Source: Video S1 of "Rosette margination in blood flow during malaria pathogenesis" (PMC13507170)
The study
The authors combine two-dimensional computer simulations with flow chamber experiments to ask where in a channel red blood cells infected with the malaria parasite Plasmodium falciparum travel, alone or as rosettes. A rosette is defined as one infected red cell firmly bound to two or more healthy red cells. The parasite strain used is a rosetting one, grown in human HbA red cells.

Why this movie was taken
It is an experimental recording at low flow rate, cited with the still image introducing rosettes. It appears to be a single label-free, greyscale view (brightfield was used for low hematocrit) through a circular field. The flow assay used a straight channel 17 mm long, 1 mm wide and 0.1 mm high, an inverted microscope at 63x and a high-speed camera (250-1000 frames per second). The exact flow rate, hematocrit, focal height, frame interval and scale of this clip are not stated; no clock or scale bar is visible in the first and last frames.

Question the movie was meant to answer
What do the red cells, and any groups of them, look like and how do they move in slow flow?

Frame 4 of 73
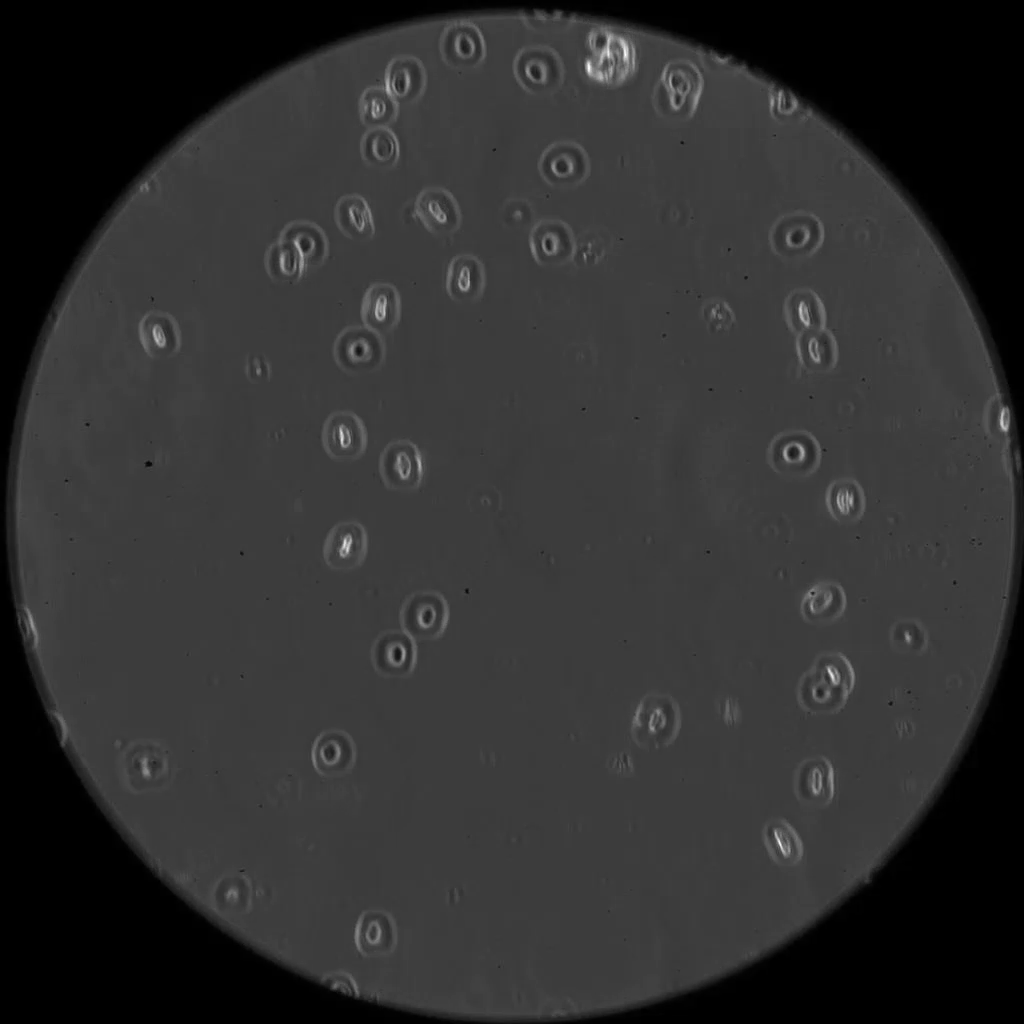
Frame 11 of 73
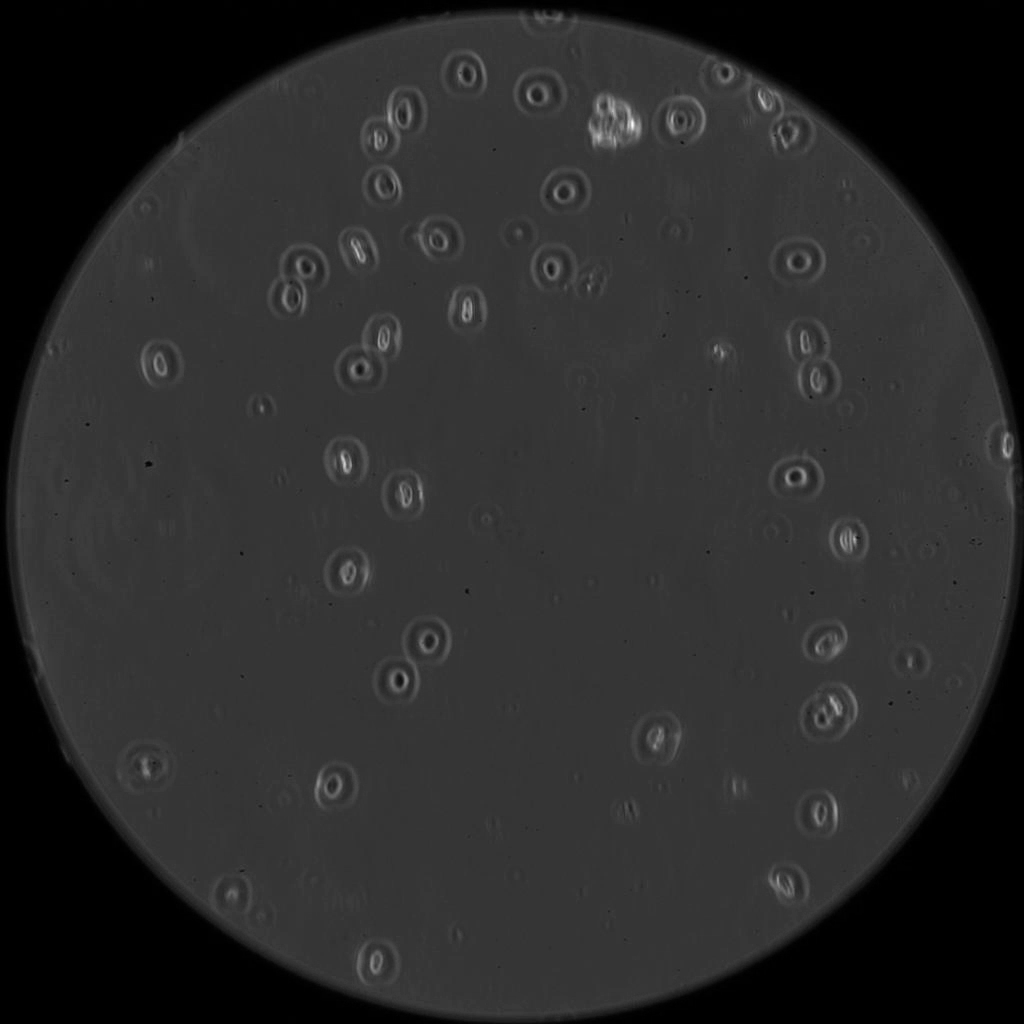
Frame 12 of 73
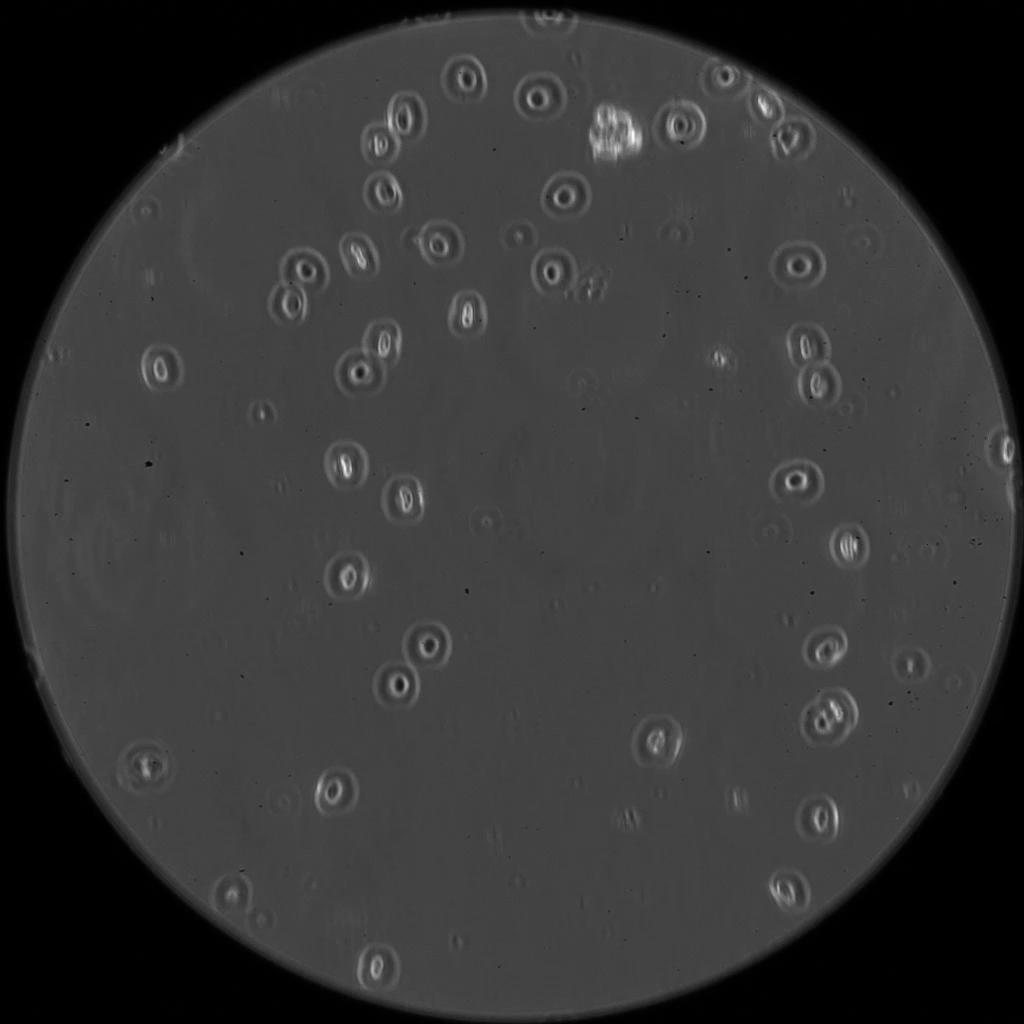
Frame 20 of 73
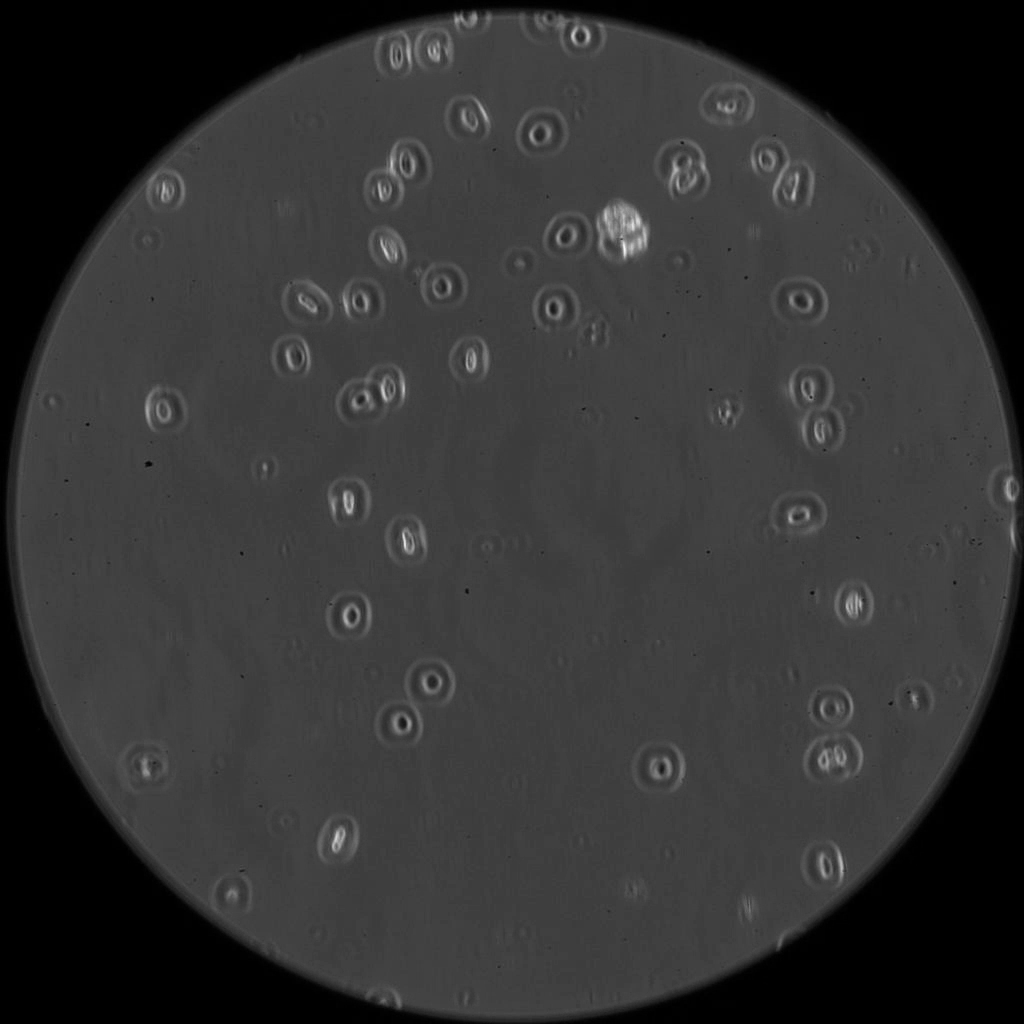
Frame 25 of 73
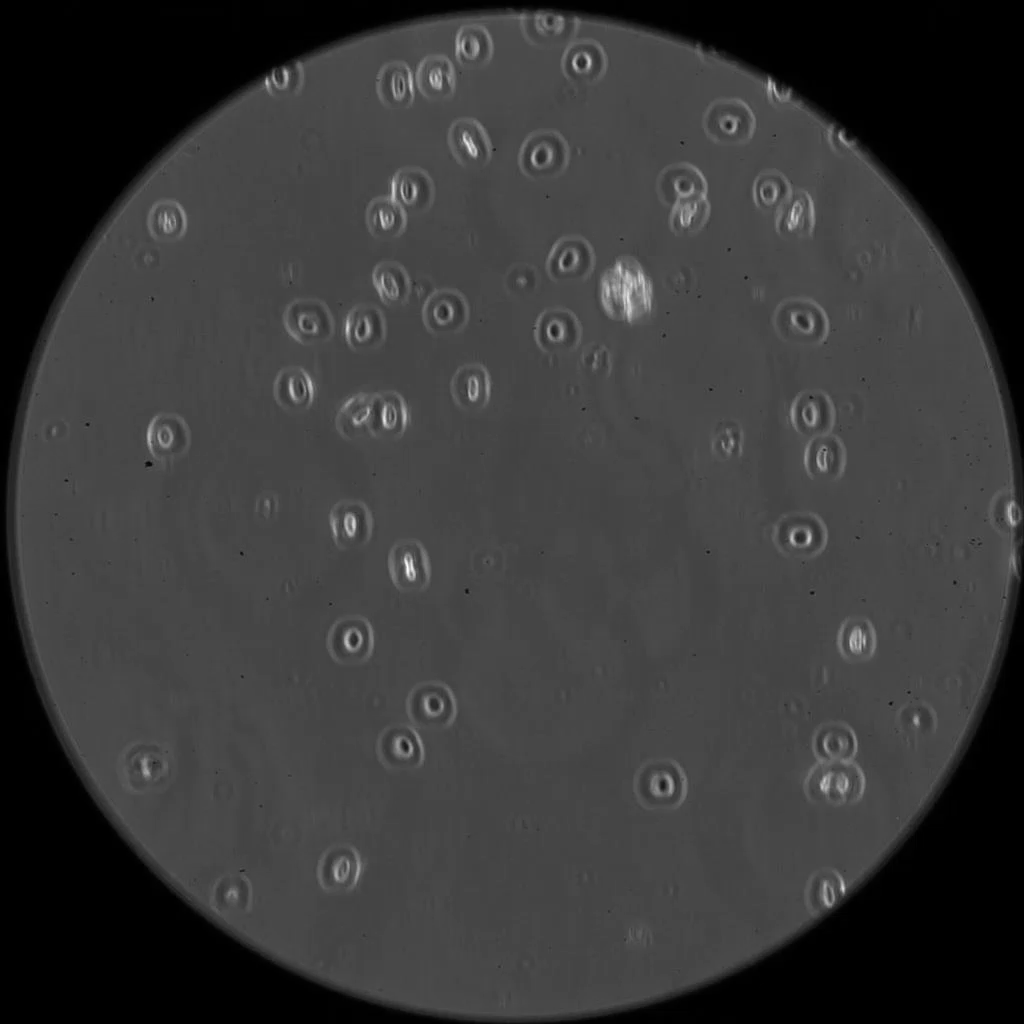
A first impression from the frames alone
The clump may have turned twice, not once: a similar knob returns near frames 40-46 as well as 68-73. Seen: a rounded or dimpled cell stands at the clump's upstream margin at about frames 4-8, a pale ring-like knob stands there at about 40-46, and a dark-centred knob at about 68-73. A ring-like cell also lies at the downstream edge near frames 19-20, about half of one interval after the first appearance. The notes read this as one turn of about 67 frames. Inference: if the mid-movie knob is the same cell, the period is nearer 33 frames. Established: a free sphere in simple shear spins at half the shear rate. A 67-frame turn puts the clump centre about one clump width from the wall. A 33-frame turn halves that to about one radius, so the clump would skim the wall. The reading of a lifted rosette versus a wall-skimming one depends on this ambiguity. Binding is supported in both cases.

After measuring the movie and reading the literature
The malaria-cell clump turns once, not twice
The one clump of malaria-infected and healthy red cells filmed here rolls through about one full turn during the clip, and the knob seen mid-movie is most likely a different cell on its opposite side, not the first cell coming round again.

What could not be tested comes first. There is one clump and one recorded return; no focal height or scale comes with this clip; the paper's figures could not be opened. The mirror test for a half turn was only suggestive, and ring tracks prefer a somewhat shorter turn than the whole-image return.

The clump is a group of red cells carried in slow flow near single cells. The first reader asked whether it turns once or twice, because a knob appears at its upstream-left margin early, midway and late. Two turns would mean it skims the wall; one would mean it rides above it.

The three sightings are real, but are most likely not one cell. In registered crops a dark-centred ring stands upstream in frames 5-11, a matching ring stands at the opposite margin in frames 41-48 while the hollow knob is upstream, and the ring is back upstream by about 65-73. The knob is best read as a second cell seen downstream at 17-24. These identities are by eye.

Three measurements do not rely on them, or only partly. First, the clump looks like itself again only near 67 frames: 15 of 15 pairs at lags 64-68 have r of at least 0.60, and 0 of 284 pairs at lags 30-37 exceed 0.5. A synthetic two-turn movie gives 0.94 at lag 34, so a second turn would have shown. Second, patches near the clump centre mostly move at no more than 2.5-3 px/frame, where one turn predicts a maximum of 2.7 to 3.3 and two turns 5.4; a speed-doubled copy reads faster, as it should. Third, the two eye-assigned rings fit 610-680 px of travel per turn best, 770 px nearly as well and 380 px badly. One turn is about 95% likely, with its rate uncertain by 10-20%.

Neighbouring cells share the clump's speed changes (r = 0.96), so those reflect the flow.

The height is inference. A free body spins at half the local shear rate (established), which puts the centre about 1.7-2.1 radii from the wall before correction. With a borrowed scale, 768 px per turn gives a gap of about 6-7 um. A lifted clump is favoured, not measured; binding was not tested.

One rosette in mmc4 also changes face, but its return is not separable from background.

The paper already says rosettes rotate in experiments, and PMC4968475 measures particle rotation near a wall. The proposed second turn is not real; only the turn count of this clump is added.

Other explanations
1. Two turns of about 33 frames (first reader). For: a knob is upstream at frames 40-46. Against: 0 of 284 pairs at lags 30-37 exceed r 0.5; surface speeds about half the expected value; ring fits 5-16 times worse at 380 px than at best. About 2-3%.
2. No rotation, only rearrangement or focus change. For: the image changes continuously and views at intermediate times correlate poorly. Against: the early arrangement returns (15 of 15 pairs r >= 0.60). About 1%.
3. One turn but uneven, or a nearer 53-59 frame period with wobble. For: both ring tracks (2 of 2) prefer shorter turns. Against: whole-image return peaks at 67. This modifies the best explanation; about 50%.
4. Frame-40 knob is partly a passing object. For: small debris passes just upstream-left at about frames 36-48. Against: the hollow knob stays with the clump to about frame 54. About 10% for part of the appearance.

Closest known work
PMC13507170 (source, opened): states that rosettes rotate in flow. Same phenomenon; no turn count or period in the passages read. Nearest for the biology.
PMC4968475 (opened, passages): counts appearance cycles to measure rotation of particles in a 0.1 mm high channel and compares with near-wall theory; reports CFD rotation about 50% above the Goldman model. Same method and physics; not rosettes. Nearest for the measurement.
PMC12687593 (opened, passages): simulated VWF-platelet aggregates lifted from walls; different cells, no rotation count in passages read.
PMC3774797 and PMC4980013 (opened, keyword passages): rosettes under flow; no body rotation in passages returned.
PMC8767062 (abstract opening only): flipping of single red cells in shear.
Left as new: only the turn count of this one clump.

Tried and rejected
Two turns: rejected by self-similarity, synthetic control, ring fits and surface speeds. Mirror matching as proof of a half turn: rejected as decisive because single-pair matches occur under unrelated symmetries. Cell B through frames 26-36: automatic track unreliable, dropped; with it included no useful period fit (rms about 5). Clump speed changes as a rotation sign: rejected, shared by single cells. mmc4 tracking before about frame 26: failed, discarded. mmc4 return: not separable from background.

